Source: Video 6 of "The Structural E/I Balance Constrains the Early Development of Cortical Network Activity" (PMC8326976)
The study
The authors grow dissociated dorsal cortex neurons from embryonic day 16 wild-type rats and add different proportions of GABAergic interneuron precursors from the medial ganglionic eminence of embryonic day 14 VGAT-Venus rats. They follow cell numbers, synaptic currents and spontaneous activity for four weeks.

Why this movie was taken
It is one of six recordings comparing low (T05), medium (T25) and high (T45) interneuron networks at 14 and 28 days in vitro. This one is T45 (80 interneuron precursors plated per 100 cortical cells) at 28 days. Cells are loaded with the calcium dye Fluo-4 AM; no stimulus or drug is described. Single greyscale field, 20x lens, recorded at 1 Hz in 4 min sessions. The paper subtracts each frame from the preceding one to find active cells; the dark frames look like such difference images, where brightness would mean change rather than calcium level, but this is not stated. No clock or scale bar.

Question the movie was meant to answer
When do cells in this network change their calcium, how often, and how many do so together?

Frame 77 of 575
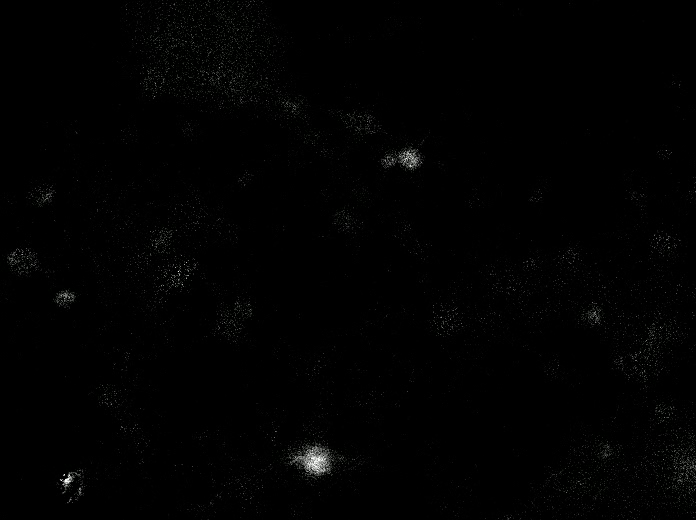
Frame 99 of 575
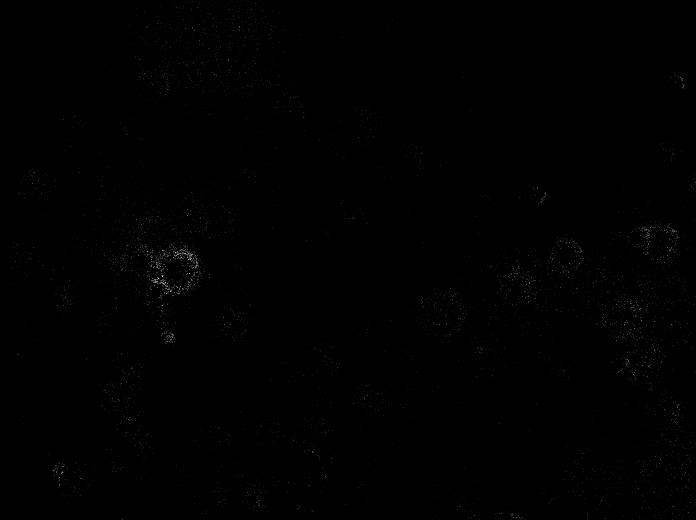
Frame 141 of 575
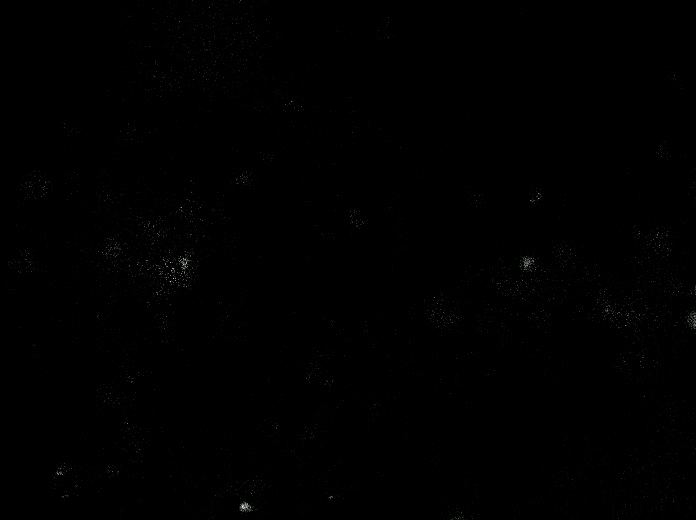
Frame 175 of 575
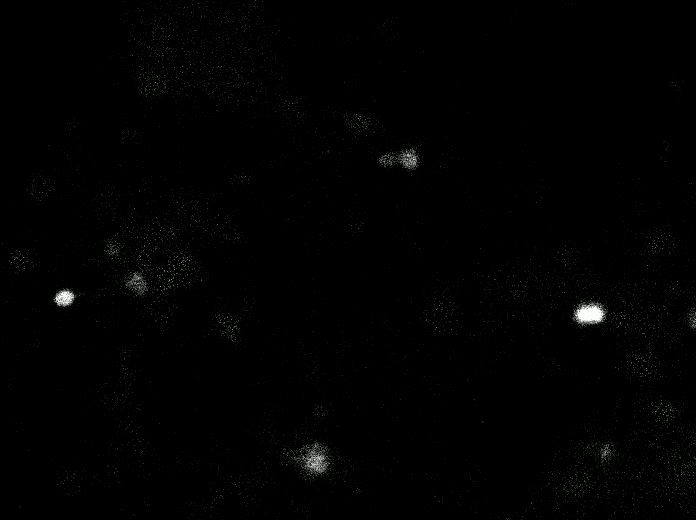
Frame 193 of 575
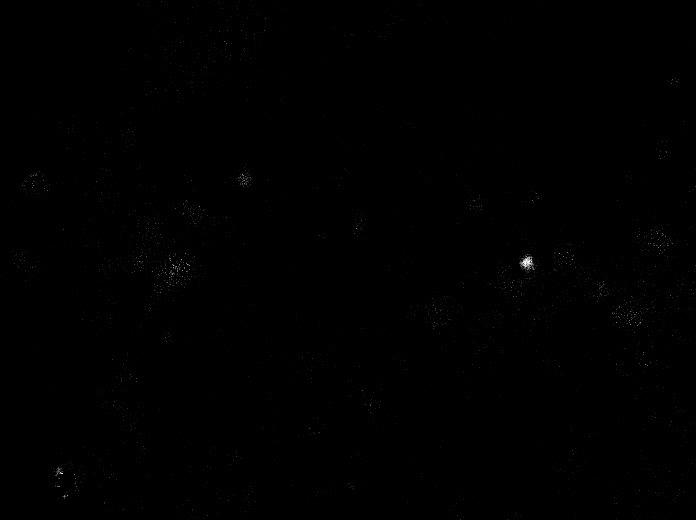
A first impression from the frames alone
Partial events reach part of the 'all-or-none' band weakly, so recruitment looks graded in some cells and switch-like in others. My notes said the upper-central band stays out of partial events. On re-inspection, the spindle-shaped neuron and a neighbour show weak signal at frames 77, 271 and 301, and one cell does so at 175. The compact soma at the lower end of the band, among the strongest in broad bursts (221, 469, 533), stays dark in the same partial events. Frame 301 is the cleanest case, because the lower-left movement marker is only faint then. Inference: partial events may be weak versions of the full burst, with some neurons scaling with drive and others firing only above a threshold. At 77 and 271 general grain is also raised, so slight movement could add to the weak signal.

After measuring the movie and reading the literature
Small bursts in one field reuse some neurons
In one recording of a rat neuron culture rich in inhibitory cells, 7 of 22 burst cells joined at least half of 12 smaller group events and 6 joined none; the paper already reports small, low-attendance bursts but does not say which cells join them, and the cause is untested.

No simulated-shift control, raw trace, spike recording or cell-type label was available, and the pattern has not been replicated: 0 of 3 other movies opened give a clean repeat. What follows concerns one field.

Neurons here do not join every burst equally. The first reader saw upper-central cells glow weakly in partial events while a bright compact soma stayed dark, and suggested that some neurons scale with drive and others switch.

The glow is present at 4 of 4 cited frames. The compact soma is dark in all four pictures, but at 77 it fires one picture later. Across 12 partial events it is dark in 10, on time in one and late in one. The upper cells are not reliably weak: at 10 and 122 one of them reaches its usual burst size. Four other band cells are dark in 12 of 12 partial events and bright in 13 of 13 full bursts, though those same cells helped define 'full'. Once active they vary in size, and another cell is intermediate. Two clean response classes are therefore not established.

Across the field, in a separately chosen set of 12 lower-attendance events, 7 of 22 burst cells join at least half and 6 join none. Membership is repeatable: split-half 0.83 against a chance limit of 0.37. Bright and dim cells both span the range.

Several measurements go the other way. Frame 100, which looks like a focus shift, also lights the upper cells and spares the big-burst-only cells; shift pictures 185 and 525 light one upper cell strongly; event 284 coincides with a strong movement marker. The display hides small rises. A model that corrects for this leaves 58 of 134 cell-events unexpectedly dark, but 76 not dark, its scale is biased upward, and it flags many dark cells in the confounded T25 movie too. One upper 'cell' may be two sources. The authors' own plot counts about 24 active cells at the event near 271, so that event may be weak rather than small (my alignment).

In T25, joining follows display brightness; T05 at 28 days and T45 at 14 days have near-complete attendance.

My reading is that cells in this field differ in how easily events recruit them; the cause is inferred and untested. The source paper already plots attendance for this recording and describes smaller, lower-attendance bursts that need GABA-A signalling. What remains is repeatable membership in one field: a modest new case of a known kind.

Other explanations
1. Display clipping hides weak rises. A truncated-Gaussian fit puts the hidden offset at about 38-53 levels (model-based, compression may bias it). It can account for darkness of (361,193) and (401,229) at 236, 284 and 301 (predicted 0-8). It does not fit the compact soma at 301 (predicted 70, seen 0.3) or 4 of 5 lower cells at 122 (predicted 25-144, seen 0.5-1.5), subject to the upward bias of the scale. About 20% as main cause.
2. Movement or focus. Against: weak marker correlation; 9 of 12 strongest-marker pictures have dark upper cells; filled somata rather than edges at the cited frames. For: frame 100 lights upper cells and not the big-burst-only cells, the very pattern at issue, though a full burst follows at 102; frames 185 and 525 light (293,107); 284 is suspect. Several pictures (36, 76, 355, 404) look hazier, cause unknown. About 10% as main cause; no simulated-shift test was run.
3. 1 Hz sampling splits an event between pictures. Explains the compact soma at 77; adjacent pictures at 175, 271 and 301 are dark for it. Accounts for 1 of the 4 cited frames.
4. Two overlapping sources at the round neighbour: parts change relative brightness between events. About 50% for that cell's apparent grading.
5. Frequently firing cells coinciding by chance. All four upper cells light together in 7 of 12 events, which makes this unlikely, but no formal chance test was run. About 5% as main cause.

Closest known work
Nearest, opened: PMC8326976 (source). Same recording; smaller-amplitude, lower-attendance bursts are stated and counts plotted. Left as new: repeatable membership of the smaller events, in one field.
PMC11555060 (opened by keyword): leader neurons start network bursts with fixed propagation; privileged cells too, but it measures initiation, not membership of small bursts.
PMC4505148 (Baltz and Voigt 2015, opened by keyword): only one passage, on double-pulse responses, matched; not read in full, so per-cell participation there cannot be excluded.
PMC2896208 (Baltz 2010): tried, not available; the source cites it for small bursts and GABA dependence.
PMC13171287 (search abstract only): population coupling as a spectrum from choristers to soloists in macaque cortex.
PMC9768383 (search abstract only): partial to large events in patterned cultures.

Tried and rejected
Video 4 as a replicate: rejected, joining follows brightness (rho 0.85). Spatial clustering of joining rates: not found (rho -0.02, n=22). First whole-field analysis mixed shift pictures 100, 185 and 525 with events (0.44 vs 0.22); rerun without them after inspection. Two sharp classes, graded and switch: not supported (intermediate cells; compact soma joins 2 of 12 partial events, one of them a picture late). Movement as the main cause: not supported, but not excluded. One script failed on array shape.

